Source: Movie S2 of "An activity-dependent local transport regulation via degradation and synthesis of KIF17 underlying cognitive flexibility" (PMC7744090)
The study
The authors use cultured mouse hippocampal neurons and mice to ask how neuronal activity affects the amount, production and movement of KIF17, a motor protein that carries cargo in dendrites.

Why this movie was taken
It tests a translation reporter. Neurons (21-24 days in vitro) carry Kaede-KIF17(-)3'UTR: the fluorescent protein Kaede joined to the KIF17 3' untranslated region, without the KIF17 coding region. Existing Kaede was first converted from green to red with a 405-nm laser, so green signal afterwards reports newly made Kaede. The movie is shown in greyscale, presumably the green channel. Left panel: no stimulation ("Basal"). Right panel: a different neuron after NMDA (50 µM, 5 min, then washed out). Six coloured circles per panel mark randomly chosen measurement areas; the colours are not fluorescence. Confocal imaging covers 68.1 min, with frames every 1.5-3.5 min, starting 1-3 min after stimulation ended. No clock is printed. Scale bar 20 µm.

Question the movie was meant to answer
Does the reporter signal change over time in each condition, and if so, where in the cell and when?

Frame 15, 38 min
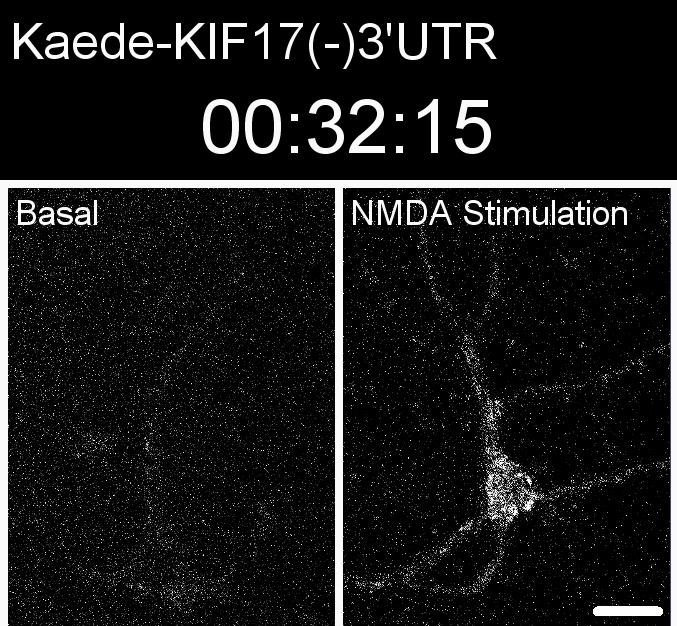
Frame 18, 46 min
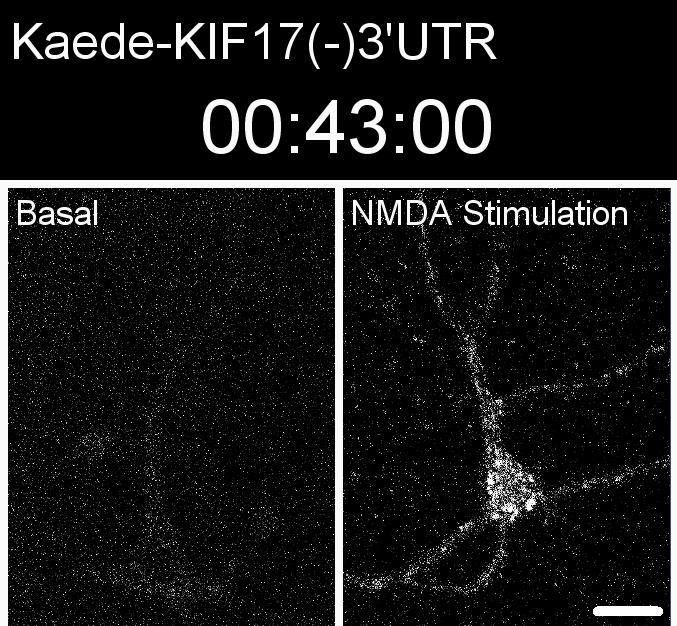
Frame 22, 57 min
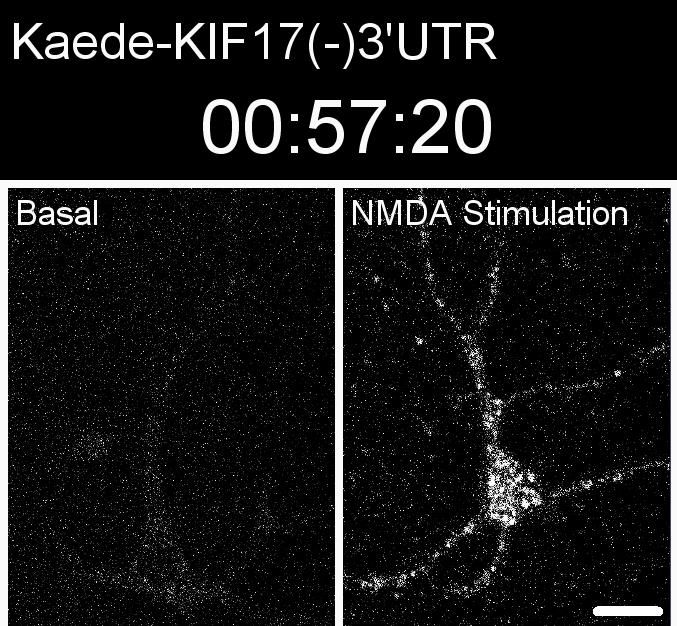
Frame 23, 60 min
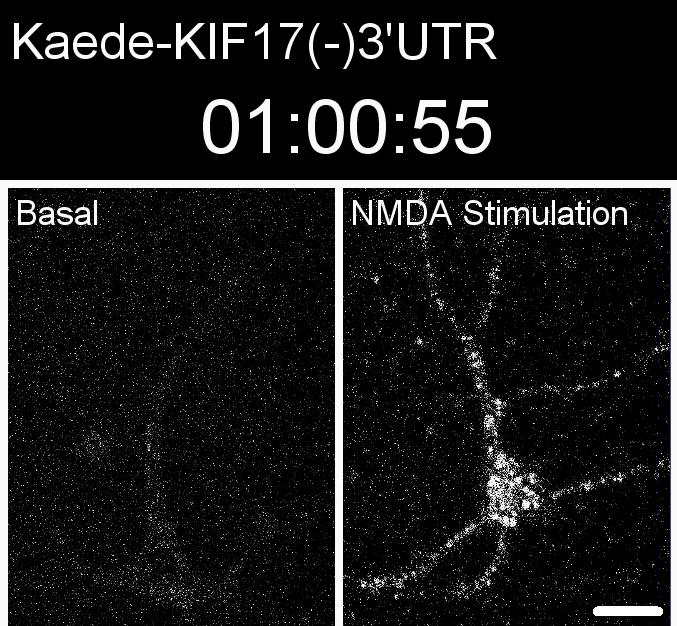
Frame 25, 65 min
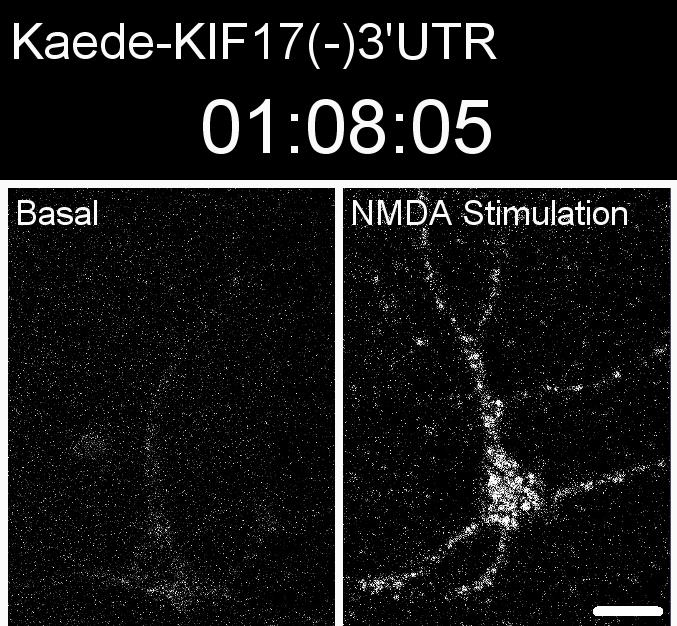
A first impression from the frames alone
A motorless Kaede reporter changes from smooth to persistent puncta after NMDA. Frames: from about 25 min on the printed clock, bright grains appear at the somatic rim. They fill the soma with coarse grains, and beads multiply along the dendrites until about 57 min. Many keep their places between views, while smooth dendritic signal changes little after about 47 min. Established: soluble protein spreads within seconds to minutes, so lasting puncta need confinement, and Kaede can aggregate. Inference: Kaede may be gathering in aggregates or lysosomes, as a stress or autophagic response to NMDA, or building up at immobile translation sites faster than it disperses. The background predicts more signal but not this change of state. Sharper focus could exaggerate it but would not readily explain the parallel rise in total signal. If confinement is general, puncta brightness is a poor map of where translation happens.

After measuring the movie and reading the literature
Newly made Kaede clumps, as the paper says
In one neuron given NMDA, the green reporter protein first fills the dendrites fairly evenly and then gathers into grains, mostly after about 40 minutes; the authors already say that this four-part protein clumps where it is made, although no test in the movies shows what the grains are.

First, what is missing: no movie bleaches a single punctum, labels an organelle or gives a z-stack, so what the grains are cannot be tested here, and a focus check came out only partly in favour.

A soluble protein should fill a dendrite evenly, so a reporter that turns into lasting grains is being confined. In the one NMDA neuron of this movie, dendritic graininess relative to brightness is about 0.08 from 14 to 36 min and 0.16 by 61-68 min. Dimming the final pattern to the earlier brightness would still have given about 0.17, so brightness alone did not hide it. The soma change is small, no greater than values before 18 min, and partly masked by saturation. The rim leads briefly, near 30 min. Grains hold for minutes and are then rearranged: the pattern at 39-47 min barely predicts the last dendritic one (r 0.19). Two of three dendrites narrow meanwhile, so a slow change of focus or shape may contribute. The single Basal neuron shows little repeatable grain.

Puncta appear in four of five other movies. Graininess rises late in six of six usable NMDA panels, but with caveats: S3 has grains from its first image, and the S6 control jump coincides with a refocus. Only the S6 RNAi panel gives a stretch at constant width; there graininess doubles by 22-27 min with no gain in signal. In S3 it rises as mean signal falls. Clumping and total synthesis are therefore not the same readout, on few cells.

The paper already gives the explanation. It says newly made Kaede does not diffuse freely, tends to aggregate because it is tetrameric and confined, and that this probably raised punctum intensity. It shows a bleached stretch that does not refill, repeats the point in legends and turns to monomeric mEos3.2 for this reason. Control-UTR and red-Kaede experiments are scored by intensity. A review reports similar confinement for Kaede-Kv1.1.

Aggregation is the likeliest cause (about 60%), by inference; focus, NMDA-induced beading and lysosomal capture remain open. The first reader's caution that punctum brightness is an imperfect map of translation sites is reasonable, and the authors partly concede it. What is left is a measured time course: an ordinary result, of low interest.

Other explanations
1. Focus, cell shape or display (about 15% as main cause in S2). For: two of three dendrites narrow; S6 control is blurred at file 18 and sharp by 20-21, when the mean goes from 9 to about 22, with width 10.6 to about 4.5 px, r = -0.85 with graininess and no matched frames. Against in S2: signal rises gradually, drift about 1 px, brightness alone excluded by the dimming simulation, width does not track graininess closely.
2. NMDA-induced dendritic beading (about 15%). For: in S6 control beads separate within about 2 min (files 20-22); graininess can rise with flat or falling mean. Against: grains also crowd the S2 soma; S4 spots lie inside the traced outline. The red form, which would bead too, is too dim to decide.
3. Capture in lysosomes or autophagosomes (about 10%). For: grains shift over about 20 min. Against: aggregating tandem fluorescent proteins did not overlap LAMP1 in HEK293T cells (PMC5535993), another protein and cell. No Kaede co-labelling found in the passages read. Untested.
4. Immobile translation sites filling faster than they disperse: compatible with the main reading and not separated from it.

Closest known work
Nearest: PMC7744090 (source, opened): same puncta and the same aggregation explanation. What is left as new is only the measured time course of graininess and its partial uncoupling from total signal.
PMC5323403 (opened): review; Kaede-Kv1.1 made in dendrites did not diffuse and stayed at hot spots (citing Raab-Graham 2006). Same restriction; differs by fusion to a channel.
PMC5535993 (opened): tandem tetrameric fluorescent proteins form foci with no FRAP exchange in 30 min and no LAMP1 overlap in HEK293T; single-unit AG4 was diffuse there. Different protein and cell.
PMC6195611 (opened): states that wild-type coral proteins tend to aggregate into granules; studies SAASoti.
Not opened: PMC4012211, autophagy of a KikGR fusion aggregate in tobacco cells; PMC12502544, NMDA-linked dendritic beading.

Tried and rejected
Local-maximum counts by compartment: invalid, the core always gave zero; not used. First S6 RNAi run included label fragments; replaced by checks. A check graininess on S2 used wide filters and cell outlines and shows no rise in the soma (about 0.13 from start to end); a check uses an eroded soma and tighter band. Block correlations in a check overlapped the reference frames (0.81) and are replaced by a check (0.67). S5 anisomycin and calpeptin graininess is inflated by tiny means and not interpreted. S5 actinomycin rises only from 0.385 to 0.504, lactacystin from 0.314 to 0.381 after its first block; S4 from 0.41 to 0.67 after a noisy first block of 0.60. Searches for an NMDA-driven change of state of Kaede found none (titles and abstracts only).

